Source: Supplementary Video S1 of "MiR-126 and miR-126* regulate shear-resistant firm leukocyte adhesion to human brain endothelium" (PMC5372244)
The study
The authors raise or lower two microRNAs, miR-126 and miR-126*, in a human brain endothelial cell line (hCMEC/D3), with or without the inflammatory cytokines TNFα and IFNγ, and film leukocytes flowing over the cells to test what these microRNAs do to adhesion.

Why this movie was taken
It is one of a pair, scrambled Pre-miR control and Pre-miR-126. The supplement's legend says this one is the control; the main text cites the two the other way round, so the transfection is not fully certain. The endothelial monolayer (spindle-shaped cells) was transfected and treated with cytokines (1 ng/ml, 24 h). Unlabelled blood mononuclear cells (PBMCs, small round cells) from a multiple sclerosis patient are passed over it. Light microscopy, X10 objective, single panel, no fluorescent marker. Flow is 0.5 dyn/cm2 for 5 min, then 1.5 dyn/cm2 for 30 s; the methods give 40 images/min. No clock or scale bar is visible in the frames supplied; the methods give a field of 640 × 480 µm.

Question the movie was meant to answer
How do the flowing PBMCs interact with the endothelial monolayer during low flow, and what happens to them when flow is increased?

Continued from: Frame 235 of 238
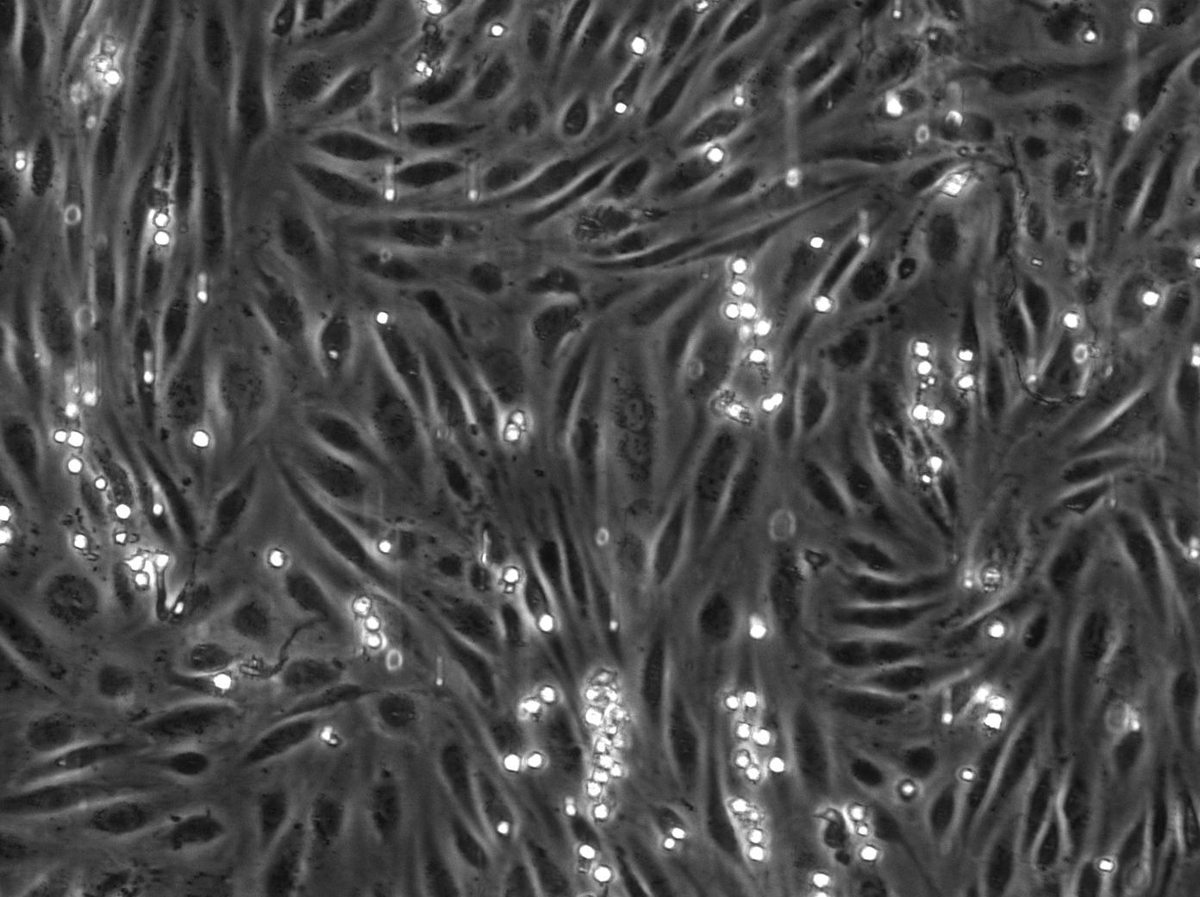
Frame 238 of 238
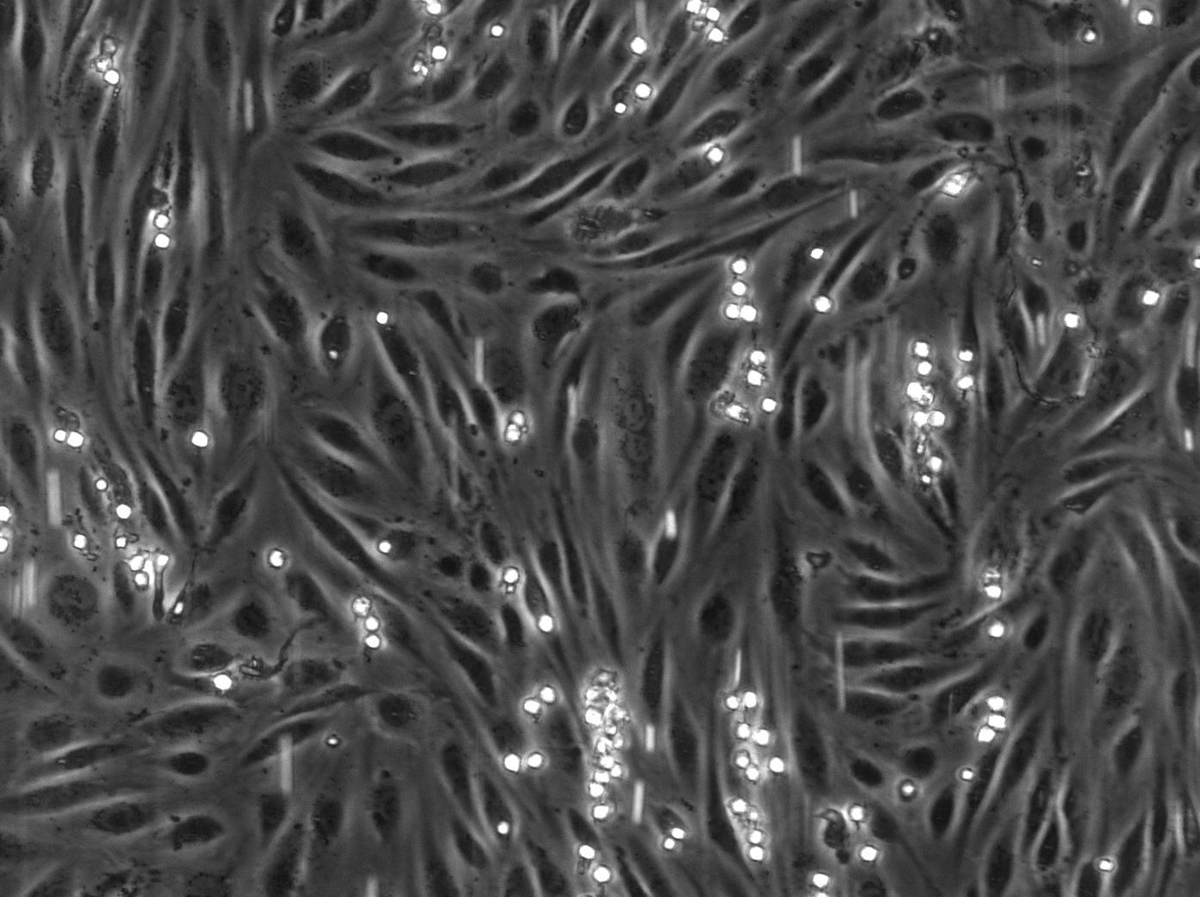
Flow has resumed over the endothelium, and the stopped-looking PBMCs of frame 235 were mostly swept away within 1.5 s. This confirms that they were arrested by the pause rather than by bonds. Of about 79 bright bodies already held before the stutter, including a few resident ones, roughly 74 are still in place, a loss close to that of earlier intervals. They include the large clump, the neighbouring chain and many single cells, as expected of integrin-mediated adhesion.

A few cells delivered by the pause stayed. One that stopped against the pair beside the fan has held for about 4 s, shifting round to their downstream side. Another, which stopped against the chain in the upper centre, seems to have been re-caught about 26 µm downstream beside a held cell. Those that had stopped below the far-left pair left at once. A group near the top edge has held for about 3 s, while a newcomer in the column by the fan is too recent to judge.

Streaks in the last frames are as short as before the pause, about 20 µm, where threefold shear should lengthen them about threefold, so the movie ends without an evident test of the stronger flow. It shows progressive, selective capture, probably amplified around held leukocytes, on a sheet that stays closed; on its own it cannot show miR-126's effect.

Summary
Inflamed brain endothelium captures flowing leukocytes by slowing them with brief bonds, then, as known from other work, holding them through integrins on VCAM-1 and ICAM-1. No molecule is labelled here. At 1.5 s per frame, the sheet began with only resident debris (0 s, frame 1), and sparse PBMCs crossed from the first seconds. The main stream arrived at about 57–70 s (frames 39–48), high above the sheet, and by 123 s (frame 83) many streaks had come down to the surface, but none held. The first firm arrests began at 147–156 s (frames 99–105). Captures then multiplied, some after creeping or slipping (220 s, frame 148), while weaker attachments let go. From about 261 s (frame 175), newcomers increasingly lodged beside held cells, building clumps and flow-aligned chains by 292–324 s (frames 196–217). From about 280 s some arrested PBMCs flattened and turned dark. Flow nearly stopped at 348 and again at 351 s (frames 233 and 235), then resumed, sweeping off most newly stopped cells. Most earlier captures remained at 355 s (frame 238). The endothelium stayed closed, with no visible retraction; passage of single PBMCs beneath it can be neither shown nor excluded.

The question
The movie answers it partly. At low flow, PBMCs pass, tether briefly, creep, or arrest, and retained cells accumulate from frame 99 to 238, from none to roughly 70; compare frames 53, 148, 196 and 238. Many attachments reverse within seconds, while others outlast minutes of flow. The response to stronger flow is not answered. The stutter at frames 233–235 falls about 5 min after the main stream arrived, so it may mark the switch, but streaks in frames 236–238 are no longer than before it. Surviving the restart is not a test of threefold shear. The paired movie ends with only about nine held newcomers, as its legend's label, Pre-miR-126, would predict, since miR-126 is known to repress VCAM-1. But fewer PBMCs streak past there too, late in the run, so supply may explain part of the difference, and one pair of fields cannot settle the labels or the size of the effect.

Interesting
1. Held PBMCs seed flow-aligned chains (frames 175–238). They may catch others through PBMC–PBMC bonds such as L-selectin–PSGL-1, or by slowing flow in their wake. I am confident of the growth, unsure of the mechanism. Blocking L-selectin or PSGL-1, or substituting adherent inert beads, would separate these.

2. Creeping PBMCs take opposite courses: one slid, paused, crept again and then stopped for good (frames 138–156), another sped up from 0.4 to 2 µm/s (frames 164–175) and was lost. Bond strengthening may compete with rupture. Confidence is moderate, from few cells; faster tracking with VLA-4, LFA-1 or chemokine-receptor blockade would test it.

3. A few arrested PBMCs change state. One crept about 9 µm, mainly against the flow, over 75 s and then turned flat and dark (frames 148–203); others darkened in place (by the fan, frames 184–216; left column, 216–225). In other work CD4+ T cells crawl upstream through LFA-1 and ICAM-1, and a change in phase brightness was taken as transmigration (PMC6527389). I am confident of the change, unsure whether it is spreading, passage or death; a junction marker, z-stacks and a viability dye would tell.

4. Lost clumps leave cells behind (frames 166–169, 201–203). Endothelial bonds may outlast links within clumps, so clump delivery could inflate capture counts. Platelets, activation or preparation could make the clumps; staining for CD41 and lineage, and comparing filtered PBMCs, would help.

